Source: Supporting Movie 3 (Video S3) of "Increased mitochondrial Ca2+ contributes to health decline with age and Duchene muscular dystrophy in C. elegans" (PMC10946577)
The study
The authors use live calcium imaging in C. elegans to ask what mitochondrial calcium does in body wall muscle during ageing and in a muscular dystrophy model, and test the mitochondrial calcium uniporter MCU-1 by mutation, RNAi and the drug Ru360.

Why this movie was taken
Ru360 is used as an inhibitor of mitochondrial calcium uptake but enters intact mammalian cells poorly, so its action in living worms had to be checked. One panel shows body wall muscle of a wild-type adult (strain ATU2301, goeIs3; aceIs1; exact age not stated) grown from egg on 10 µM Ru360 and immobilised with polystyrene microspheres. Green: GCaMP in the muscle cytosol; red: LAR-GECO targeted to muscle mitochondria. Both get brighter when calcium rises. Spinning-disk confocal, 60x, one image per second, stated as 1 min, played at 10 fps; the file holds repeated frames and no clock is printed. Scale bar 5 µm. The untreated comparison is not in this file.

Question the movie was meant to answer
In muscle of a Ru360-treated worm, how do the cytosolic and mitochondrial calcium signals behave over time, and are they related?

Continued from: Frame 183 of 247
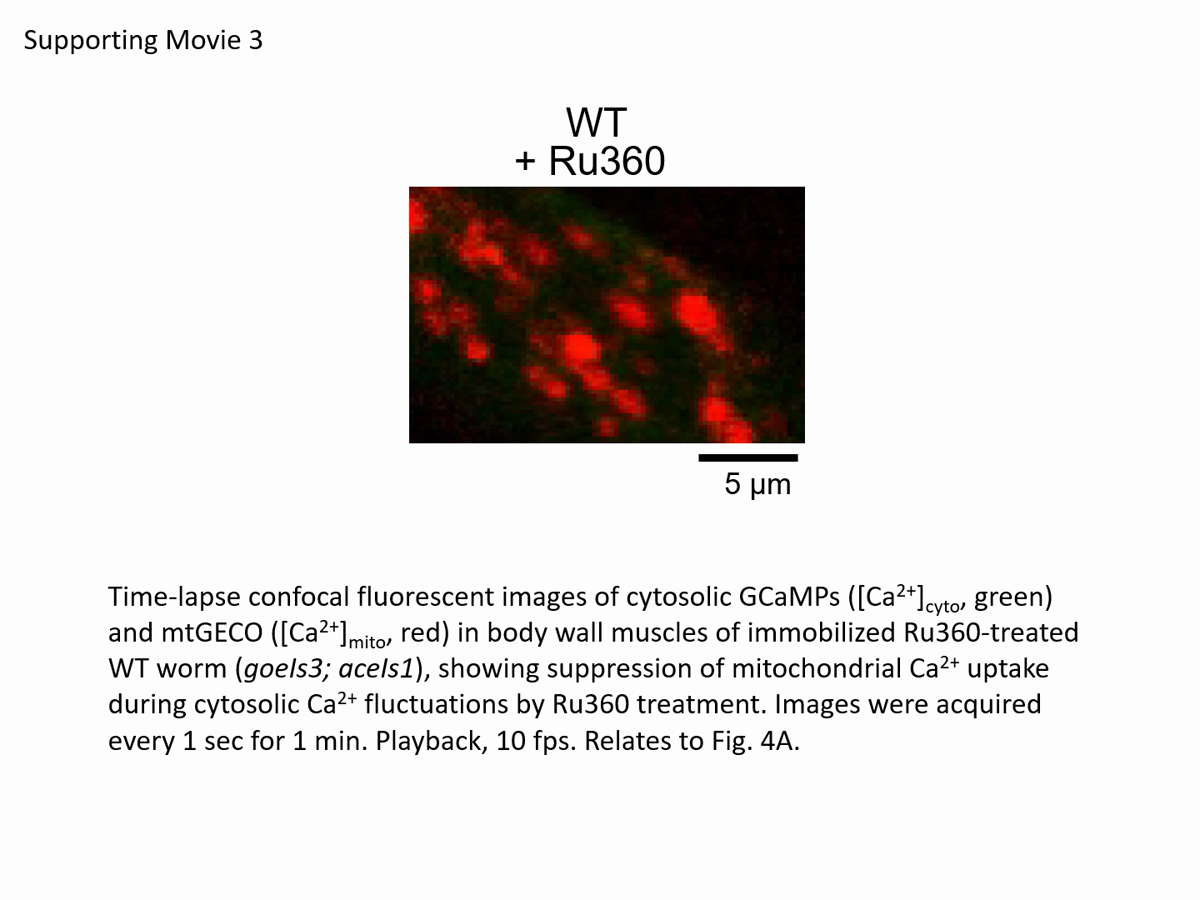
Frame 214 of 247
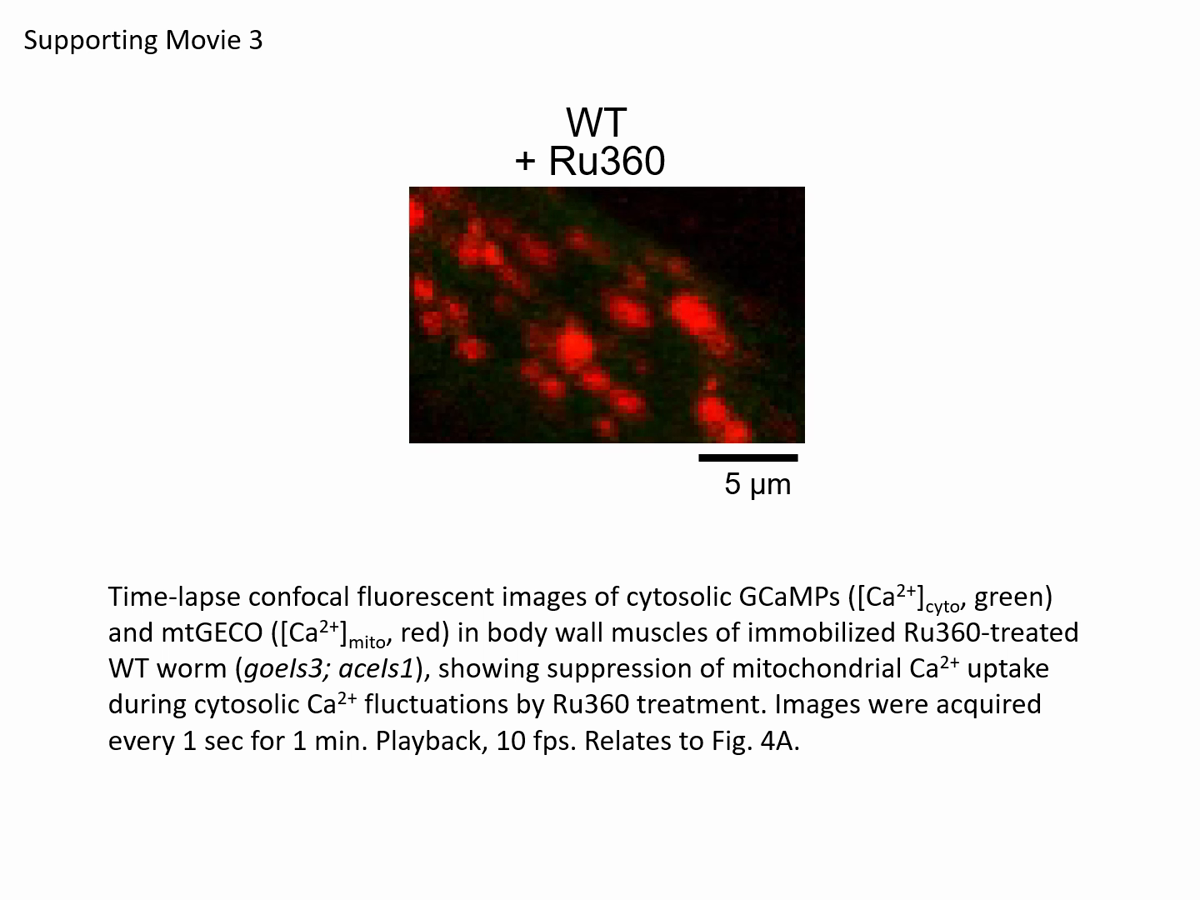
The muscle stays at rest for about ten seconds, with no visible change in its mitochondria. GCaMP remains faint between the mitochondria and along the outer edge, and the flank strip stays quiet until the last image, where both lift barely above baseline, perhaps the first sign of another rise. About 21 seconds have now passed since the fourth onset, approaching the 25-second pause before it, so excitation had probably stopped again while SCA-1 and plasma-membrane exporters held calcium low.

LAR-GECO stays level in bright and dim mitochondria, with no late gain and no slow decline. A matrix loaded during the fourth rise might now be losing calcium through exchange, so this flat signal fits little having entered through MCU-1. It cannot by itself separate that from retained calcium or changes too small for this sensor.

The mitochondria shift by about a tenth to a third of a micrometre, including the large one near the outer edge. That suggests slight drift or a passive pull from nearby tissue, unlike the uneven sliding during contraction and relaxation.

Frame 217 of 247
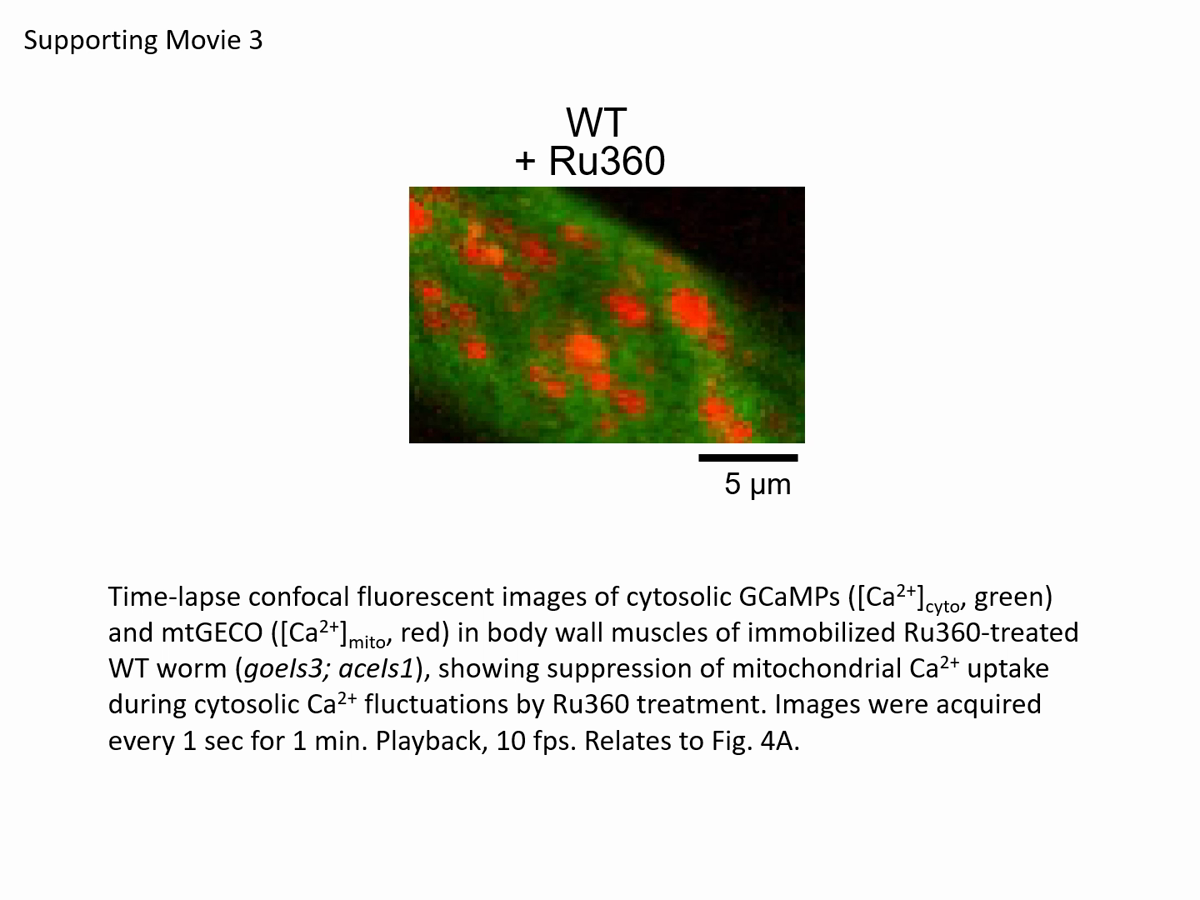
The mitochondria-rich muscle fires a fifth cytosolic calcium rise about 22 seconds after the fourth began, and its mitochondria again show no visible uptake. GCaMP jumps from near baseline throughout the cytosol and along both flanks within about one acquired image, as a fresh burst of action potentials through EGL-19, amplified by UNC-68, would produce. Excitation and stored calcium therefore still support a full response late in the recording.

The muscle probably contracts at once: the central mitochondrion slides about 0.5 µm along it while the large one near the outer edge barely moves, much like the uneven movement seen at frame 150.

LAR-GECO does not brighten beyond the haze that follows GCaMP across the cytosol, probably spill-over. Mitochondria look less distinct because that haze lowers their contrast, not because their own signal falls, and the central one takes on a mixed hue from GCaMP overlap. This supports blocked MCU-1, but uptake after the onset remains to be checked for this rise.

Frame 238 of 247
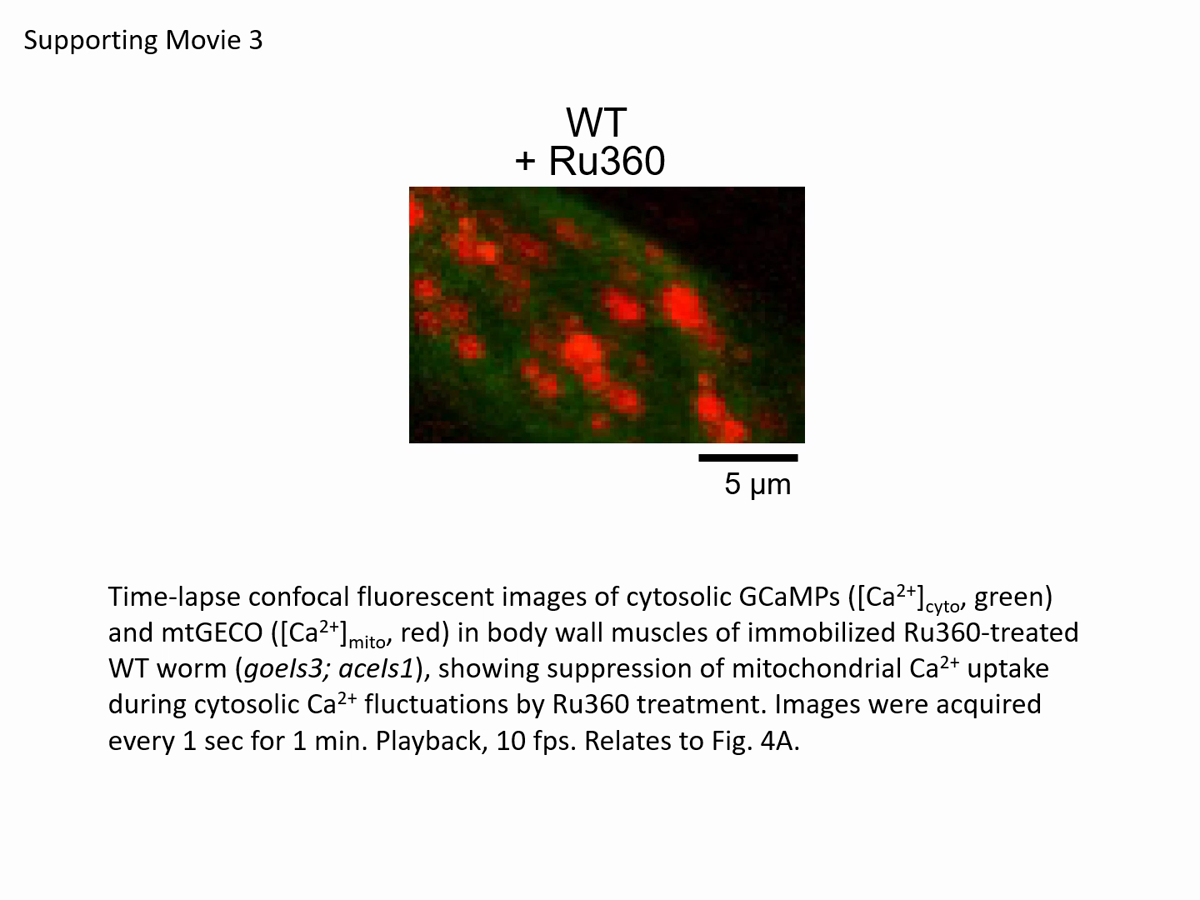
The muscle peaks and then clears about three quarters of its fifth cytosolic calcium rise, and its mitochondria still show no convincing uptake. GCaMP brightens for about another second, strongest along the outer edge and beside the mitochondrial cluster near one end, then fades throughout the cytosol and the flank strip over the next six seconds, with a half-time of about five. Calcium is still raised across the cytosol and flank strip, so SCA-1 and plasma-membrane exporters are still at work late in the recording.

LAR-GECO does not climb with the peak. Mitochondria look crisper, and the central one loses its mixed hue, only as GCaMP fades, which reduced overlap and better focus can explain. The large mitochondrion near the outer edge moves about 0.7 µm and most others by 0.2 to 0.4 µm, perhaps by drift or shortening; the central one has begun to slide back.

Five rises without a matching matrix signal fit MCU-1 block by Ru360 that reached the muscle. Only an untreated worm can show that this sensor would otherwise have responded.

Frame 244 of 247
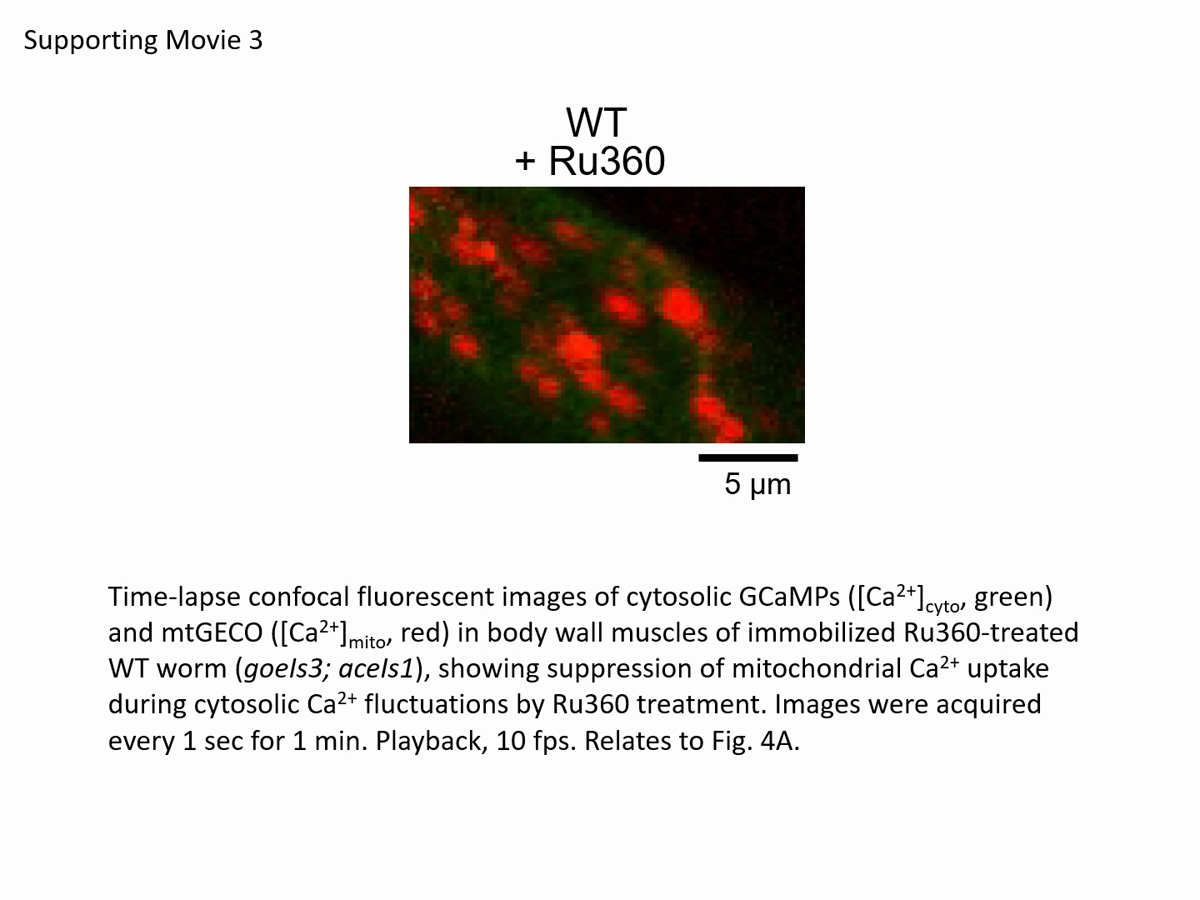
The muscle clears part of the calcium left from its fifth cytosolic rise, and its mitochondria still show no delayed uptake. GCaMP fades over about two seconds, most clearly in the flank strip, where about half of the remaining signal goes, and more slowly between the mitochondria, leaving a weak signal still above rest. SCA-1 and plasma-membrane exporters probably continue this clearance.

LAR-GECO stays nearly level, and slightly crisper outlines again fit reduced GCaMP overlap. Mitochondria move by no more than about 0.3 µm, too little to separate relaxation from drift.

Across the movie, cytosolic calcium rises and falls repeatedly while matrix signal shows no matching change. This uncoupling supports MCU-1 block by Ru360 in the living worm, but without an untreated control in the same recording it cannot prove the cause or exclude small uptake.

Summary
Body wall muscle contracts when excitation raises cytosolic calcium, known from other work to use EGL-19 entry and UNC-68 release; SCA-1 and membrane exporters then clear it. Mitochondria normally can take up some through MCU-1.

The file holds 81 different images, so one per second gives about 80 s rather than the stated minute. A flank strip, probably a neighbouring cell, fired first at 4–5 s (frames 14–17). The main muscle followed at 6–7 s (frames 20–23) and fired again at 16 and 23 s (frames 50, 71). Each steep rise took a second or two and lost half its height in four to five seconds. Calcium was near rest by about 33 s (frames 101–108). The strip then fired alone at 38–44 s (frames 117–135). The whole muscle fired again at 48–49 and 71 s (frames 147–150, 217), recovering after the fourth rise by 60 s (frame 183) and nearly so at the end. Inner mitochondria slid unevenly with these rises, suggesting contraction. LAR-GECO never increased with or after a rise beyond the GCaMP spill-over seen in the cytosol too, so excitation and clearance continued without detectable matrix uptake.

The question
Cytosolic calcium rises and falls repeatedly, while the mitochondrial signal stays nearly flat, with no visible coupling. Frames 1 and 50 contrast rest with a rise; frames 108 and 183 show recovery without matrix gain. Frames 150–165 and 217–244 repeat the result after long pauses. With spill-over removed, the unsaturated mitochondria change by only a few per cent and do not follow GCaMP, now or seconds later.

The movie answers clearly that no large mitochondrial response accompanies these rises. It answers only partly whether Ru360 is the cause. The untreated wild-type panel of the paper's Movie 2 shows that the sensor can respond: its mitochondria brighten by roughly 35–50% within one to two seconds of each cytosolic rise and stay bright for many seconds after GCaMP has fallen. The *mcu-1* mutant beside it shows only small changes. This supports the caption's "suppression", but it is one worm each, with unknown display scaling. Low sensor affinity and clipped bright pixels could hide small uptake. In worm pharynx, small matrix oscillations persist without MCU-1 (PMC7696937), so flat LAR-GECO does not exclude another minor route.

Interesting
1. The flank strip leads the first rise by about two seconds, fires alone between frames 114 and 135, but joins the main muscle at frames 147–150. It is probably a neighbouring cell with weak or variable coupling (moderate confidence). A membrane marker with faster imaging, then gap-junction mutants such as *unc-9*, would test this.

2. Cytosolic calcium here takes four to five seconds to fall by half, and about as long in the *mcu-1* mutant of Movie 2, but only about one second in its untreated wild type. Mitochondrial uptake may normally help clear the cytosol, or the untreated muscle may simply have had shorter bursts (low to moderate confidence, one worm each). Evoking a fixed stimulus in several treated and untreated worms would test this.

3. From frame 1 to 244, the large mitochondrion near the outer edge moves about 1.9 µm and the central one only about 0.5 µm. Up to the rest at frame 214 the difference is smaller, about 1.3 against 0.9 µm, so much of it is shared drift plus the unfinished relaxation of the last rise (confident of movement, unsure of cause). Mitochondria may also lie in layers or cells that move differently. Marking dense bodies and membranes, with and without blocked contraction, would test this.

